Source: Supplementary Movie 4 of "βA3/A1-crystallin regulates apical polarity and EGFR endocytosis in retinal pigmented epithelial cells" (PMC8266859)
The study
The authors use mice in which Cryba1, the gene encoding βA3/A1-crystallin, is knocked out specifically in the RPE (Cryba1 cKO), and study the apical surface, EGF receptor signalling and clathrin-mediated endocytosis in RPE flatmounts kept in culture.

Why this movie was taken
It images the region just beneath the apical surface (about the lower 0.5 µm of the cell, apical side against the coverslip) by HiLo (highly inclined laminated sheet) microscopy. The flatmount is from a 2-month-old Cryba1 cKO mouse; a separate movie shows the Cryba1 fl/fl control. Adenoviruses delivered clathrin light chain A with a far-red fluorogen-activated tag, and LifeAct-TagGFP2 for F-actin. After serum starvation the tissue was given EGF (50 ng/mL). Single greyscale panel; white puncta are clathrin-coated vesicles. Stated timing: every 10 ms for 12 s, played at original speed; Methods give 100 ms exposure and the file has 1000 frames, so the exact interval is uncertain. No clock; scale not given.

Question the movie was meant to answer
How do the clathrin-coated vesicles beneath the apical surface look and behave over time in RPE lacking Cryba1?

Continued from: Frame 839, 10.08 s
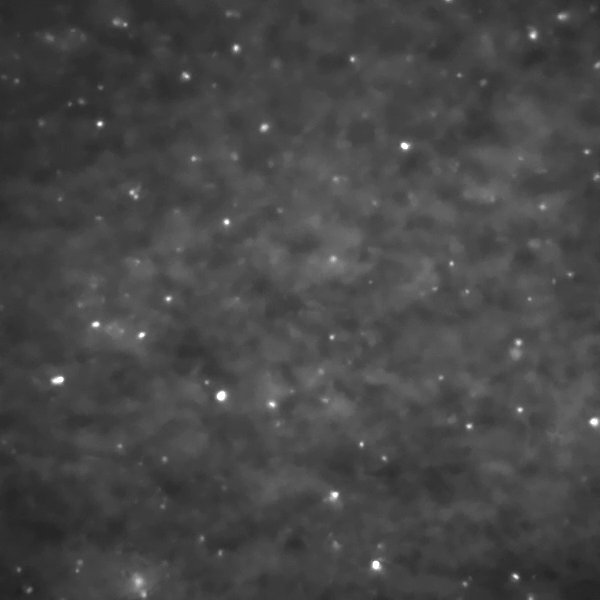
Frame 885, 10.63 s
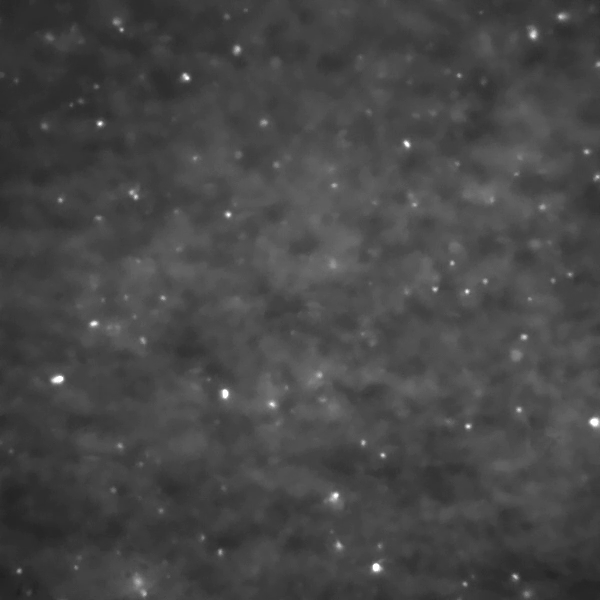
Clathrin carriers still move by short excursions, and one now shows slow net travel without blinking. The compact coat above and left of centre creeps toward the upper edge by little more than its own width, moving mostly late in the interval. Loose tethering, or slow shifting of the actin cortex or membrane it sits on, would fit. The mobile carrier farther right dims sharply, recovers and barely moves, another probable dip.

Right of centre, two small coats brighten, weaken and strengthen again, joined late by a third. Renewed signal there supports the earlier guess of a dip over uncoating. By contrast, the coat just below centre disappears abruptly and stays gone, so uncoating or rapid retreat remains open.

The rounded body at lower left wanders slightly and ends elongated in a new direction, supporting a turning endosome or coat pair. Farther right, a coat draws away from its broad, hazy neighbour, which stays put, confirming they are separable.

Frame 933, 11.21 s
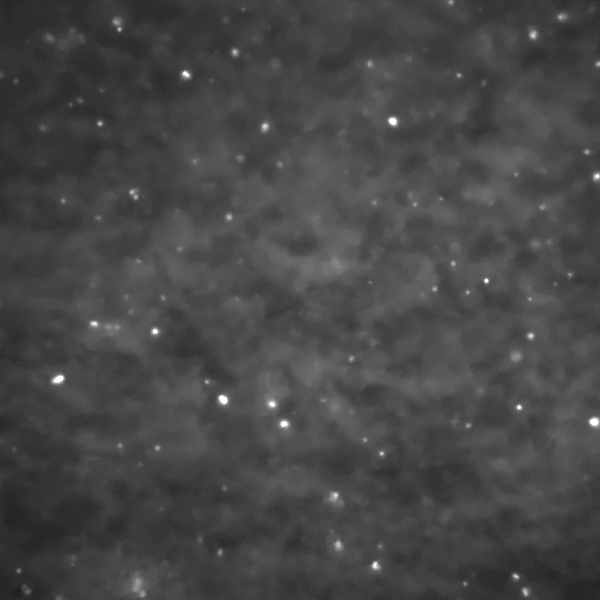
The mobile clathrin carrier above and right of centre now makes its most persistent excursion so far. It advances a few of its own widths toward the upper edge, dims more than once on the way and ends very bright. This weakens my reading of simple loose confinement: gradual escape from a cage, cortical flow or a motor could each contribute, though its earlier reversals still allow diffusion. Left of centre, another coat creeps a short way as it strengthens, probably rising into the lit layer.

Below centre, a coat brightens over several steps with hardly any movement, from almost nothing. Seen alone it would look like assembly, but a coat held this same site for most of the movie, faded earlier and pulsed here only moments ago. A long-lived carrier returning to the lit layer is therefore likelier than a new pit, although a second pit forming at the same place cannot be excluded.

Right of centre, two neighbours trade brightness without moving, again arguing against a focus shift. The body at lower left shrinks, recovers and changes orientation, consistent with a turning endosome or coat pair.

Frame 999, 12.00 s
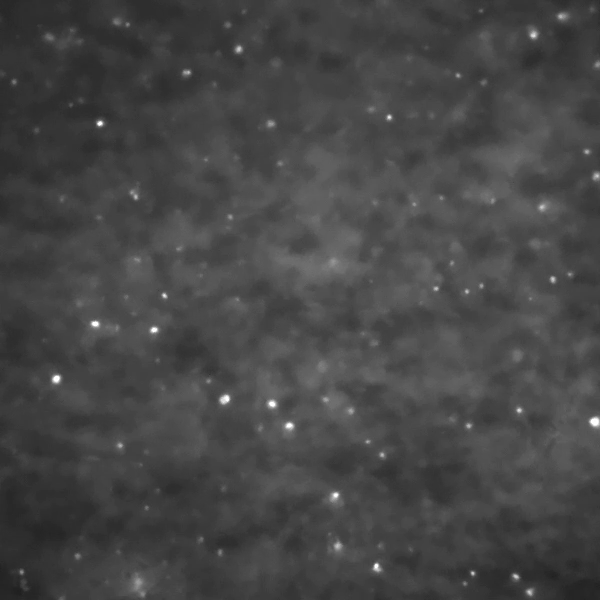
Clathrin carriers end the movie still mostly confined. The mobile one above and right of centre stops advancing: it dips to a faint spot, flares again almost in place, then dims, shifting only slightly. This weakens my suggestion of cortical flow or a motor; loose confinement again fits better.

Below and left of centre, the elongated body drifts slightly toward the lower edge, turns as it changes shape, and returns, as a tethered endosome or coat pair jostled by its surroundings might. On the left, one bright coat dims to about half and recovers, another probable dip. A weak neighbour fluctuates, sinks to a trace and then brightens to well above its starting level, almost in place; such an uneven course also fits movement in depth better than steady clathrin addition. Just below centre, one coat fades in the first half and stays gone; uncoating or retreat remain open.

The mutant cells thus show local pulsing without long directed runs. Whether loss of βA3/A1-crystallin causes this requires the control movie.

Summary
RPE cells gather receptors into clathrin-coated pits at the apical surface; freed vesicles normally uncoat and cross the actin cortex. These cells lack βA3/A1-crystallin and had received EGF. Tagged clathrin light chain marked several dozen scattered structures, most of them compact, with some pairs and hazy clusters. Their overall layout survived from 0 to 12 s: 35 of the 60 bright structures present at the start could be followed to the end, so many carriers were probably membrane-anchored, tethered or caged.

Change was local. Many carriers pulsed or vanished and returned in place, while neighbours did the opposite, which suggests movement in depth through the thin lit layer. A site right of centre faded by 8.95 s and recovered by 9.52 s; a coat below centre, present for most of the movie, was weak by 9.52 s and bright again by 11.21 s. One carrier above and right of centre was strong by 5.87 s, travelled several of its own widths with pauses and reversals, and stopped advancing by 12 s. A ring-like haze tightened into a bright body by 8.95 s, then turned and shifted slightly. Some losses were not followed by visible recovery, leaving uncoating possible. No carrier made a long directed run.

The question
The movie answers the question partly. Beneath the mutant apical surface, clathrin carriers are sparse, unevenly bright and mostly confined, with frequent local pulsing and few excursions: nine in ten followed paths ended within about two and a half coat widths of where they began. Matching sites at 0.00, 3.80, 7.02, 8.95 and 12.00 s show the confinement; the mobile carrier at 7.02, 8.95 and 12.00 s shows the exception.

Confinement alone is not a mutant feature. In the companion control movie a similar share, 49 of 86 bright structures, also stays to the end, and movers take steps of similar length in pixels. The authors describe the mutant carriers as moving dully and some as larger. Bright mutant spots are slightly broader here, but brightness and magnification are not known to match, and one field per genotype does not establish either difference. Nor does the movie show that EGF caused the behaviour, because no pre-EGF frames are included. F-actin and cargo are not visible, so caging and uptake remain inferences. The uncertain interval (12 s, or about 100 s at 100 ms per frame) prevents reliable lifetimes and speeds.

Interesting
Some compact coats, such as one toward the upper left, occupy nearly the same sites in all five frames. They could be long-lived clathrin plaques, stalled pits or tethered vesicles. Persistence is fairly certain, stalling is not: in cultured fibroblasts pits last about 60 s and plaques several minutes (PMC2731173), so 12 s is unremarkable, whereas 100 s would be long for many pits. Confirmed timing, dynamin imaging and a surface-accessibility assay would test this.

Carriers blink repeatedly in place while neighbours do not. Vertical bobbing is moderately likely, but tag fluctuation could contribute. Fast two-depth imaging with a second, constitutively fluorescent clathrin tag would separate them. Mild actin perturbation would test whether the cortex limits the motion.

Hazy compartments gain and lose compact cores, and the lower-left body changes orientation. These could be clathrin-bearing endosomes or clustered coats; confidence is low near the resolution limit. Labelled EGF with EEA1 or Rab5 imaging, plus correlative electron microscopy, could identify them.

